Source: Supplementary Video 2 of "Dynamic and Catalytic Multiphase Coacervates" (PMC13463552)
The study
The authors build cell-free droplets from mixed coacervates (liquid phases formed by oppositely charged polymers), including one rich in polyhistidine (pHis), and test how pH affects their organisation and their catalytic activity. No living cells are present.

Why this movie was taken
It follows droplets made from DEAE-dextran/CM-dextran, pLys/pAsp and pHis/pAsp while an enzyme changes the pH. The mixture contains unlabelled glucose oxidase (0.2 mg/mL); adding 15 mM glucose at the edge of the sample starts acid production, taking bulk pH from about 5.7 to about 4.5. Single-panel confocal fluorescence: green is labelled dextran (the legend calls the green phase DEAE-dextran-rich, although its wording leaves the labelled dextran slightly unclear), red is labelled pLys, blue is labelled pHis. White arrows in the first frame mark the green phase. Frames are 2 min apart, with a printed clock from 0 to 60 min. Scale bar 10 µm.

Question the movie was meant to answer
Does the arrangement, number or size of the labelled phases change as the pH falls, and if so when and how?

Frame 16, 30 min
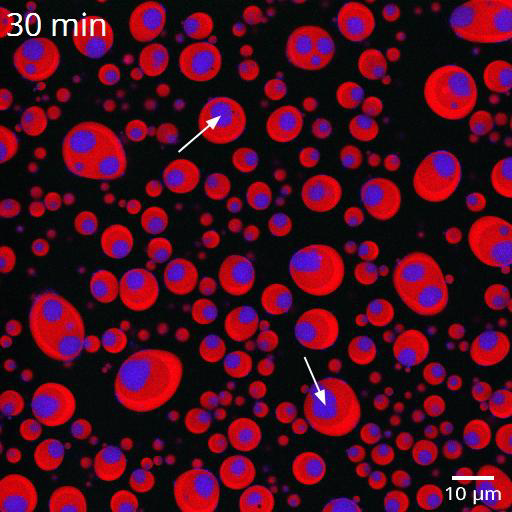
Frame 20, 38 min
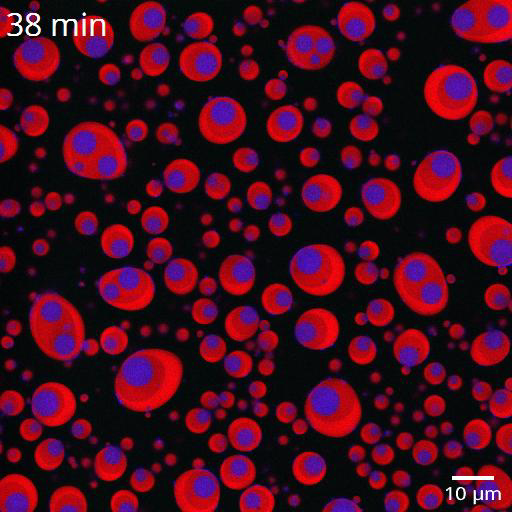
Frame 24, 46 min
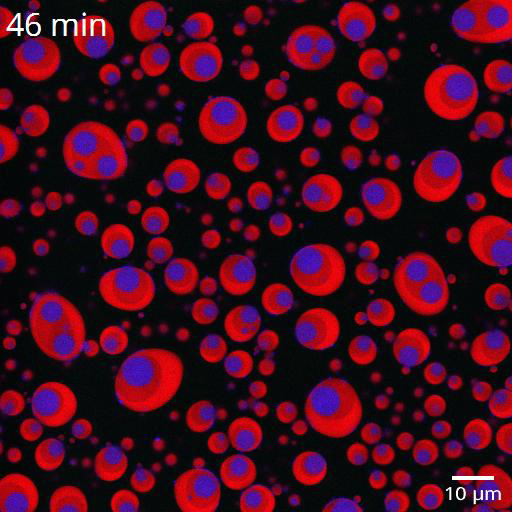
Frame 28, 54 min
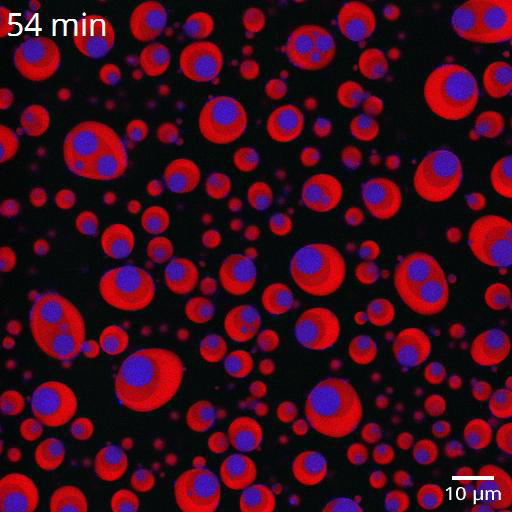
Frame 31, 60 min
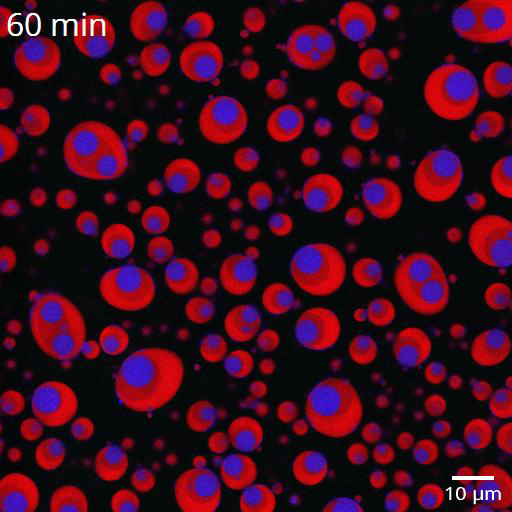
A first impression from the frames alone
PLys splits into two coexisting liquids, bright outside dim, as the dextran phase vanishes. Frames: from about 26 min a bright pLys layer with a sharp edge surrounds a dimmer pLys liquid that holds pHis, and the two stay distinct to 60 min. The background names one pLys phase, so a three-liquid droplet without dextran is not simply the starting system minus one phase. Inference: CM-dextran may have changed partner from DEAE-dextran to pLys, leaving pLys/pAsp as the dim liquid. The sharp edge and long persistence argue against an effect of optical sectioning.

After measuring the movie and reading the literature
Acid splits one droplet layer into two
As acid builds up and the dextran coat disappears, the polylysine part of the large droplets becomes a bright outer shell around a dimmer middle liquid, a change the authors describe, draw and plot in their own paper.

First, what could not be tested: no z-stack, no bleaching recovery of the polylysine (pLys) layers, and no control lacking only CM-dextran. One control came out against my measurement: my step test also passes 6 of 8 droplets at pH 6 in Video 3, at a weak ratio of 1.13.

The droplets begin as three nested liquids: a green DEAE-dextran coat, a red pLys liquid and blue polyhistidine (pHis). The first reader noticed that when acid removes the coat, the red part becomes a bright shell around a dimmer middle layer. That is real in the large droplets. A step towards a brighter outside appears in 7 of 10 measurable droplets at 30 min, 12 of 14 at 46 min and 14 of 15 at 60 min, while the median outer/middle ratio rises from 1.15 to 1.30. The egg-shaped droplet at 38 min shows three plateaus, near 75, 175 and 235, with blue at background in both red layers. Small droplets were not counted.

Other movies agree in part. Urease Video 1 runs backwards: the step is present in 10 of 10 droplets in acid and 0 of 9 after 18 min. Video 3 starts in acid with 7 of 12 passing and a yellow shell where CM-dextran and pLys coincide. In Video 4 the middle liquid is dark for CM-dextran. So the reader's guess about composition, CM-dextran outside with pLys and pLys/pAsp inside, is largely right, although pAsp also lies outside and some pHis lies in the middle. The guess about cause, CM-dextran changing partner from DEAE-dextran to pLys, is untested; the authors stress pHis-polyanion interactions instead.

Two of my own additions failed or shrank on a count. A bright rim under a remaining dextran coat, seen in the egg at 24 min, was not found in the counted coated droplets (0 of 5 at 24 min, 1 of 11 at 22 min). The softened inner edge at 60 min is shown only for the egg.

None of this is new. The paper says of this movie that "a second pLys-rich phase emerged", draws two red layers in Figs 3e and 4a, plots this experiment in Supplementary Fig 24a, and places CM-dextran in the outer pLys phase in Supplementary Figs 19 and 24b. One cation forming coexisting coacervates with two polyanions is also known elsewhere (PMC9828839). What is left is only the per-droplet counts and the slowly growing contrast.

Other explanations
(1) Blur or sectioning of one pLys phase (about 4%): for it, the step test passes 6/8 droplets at pH 6 in Video 3 at ratio 1.13; against it, three plateaus, ratios up to 1.30 here and 1.79 in Video 1, and loss of the step in Video 1 (10/10 to 0/9). (2) Clipping or bleaching (<1%): clipping is 2% or less from frame 15 and the ratio rises while red dims. (3) Changed pHis-polyanion interactions drive the split and CM-dextran follows (about 45%): the authors' emphasis; the split coincides with pHis coalescence at 20-30 min and the ATP system does not reorganise at low pH. Not separable from partner exchange here. (4) Dye response making two levels of one liquid (<3%): the compartments also appear with CM-dextran and pAsp labels and are drawn from separate labels by the authors.

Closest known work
Nearest: PMC13463552 (opened, source paper): same movie, same finding, same location of CM-dextran; nothing substantial is left as new, only the per-droplet counts and ratio over time. PMC9828839 (opened, passages): one cationic peptide with two polyanions of different affinity gives multiphase droplets; same principle, different polymers and trigger. PMC8179374 (opened, passages): glucose oxidase lowers pH and drives DEAE-dextran coacervates and polyion self-sorting into multiphase droplets; the enzyme is itself the scaffold and no pLys double layer is described in the passages read. PMC12716314 and PMC12462745: search abstracts only, not opened.

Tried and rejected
Bimodality count as proof: rejected, it passes pH 6 droplets. My earlier claim that the bright rim generally forms under the remaining dextran coat: dropped, 0/5 coated droplets at 24 min and 1/11 at 22 min. My earlier claim of general edge softening: narrowed to the egg-shaped droplet, since 14/15 droplets still show a step at 60 min; widths were not compared. Hand-drawn profiles missed the droplets and were discarded. Red-versus-blue histograms show a spread of red at low blue from frame 12-13, so the dim layer is not just pHis overlap. The step test itself has false positives (Video 3, 6/8 at 60 min) and misses (Video 1, 1/8 at 2 min). A source-paper word search for a version without CM-dextran found only two-phase pHis/ATP + pLys/pAsp droplets, a different system. Four literature searches found nothing closer.

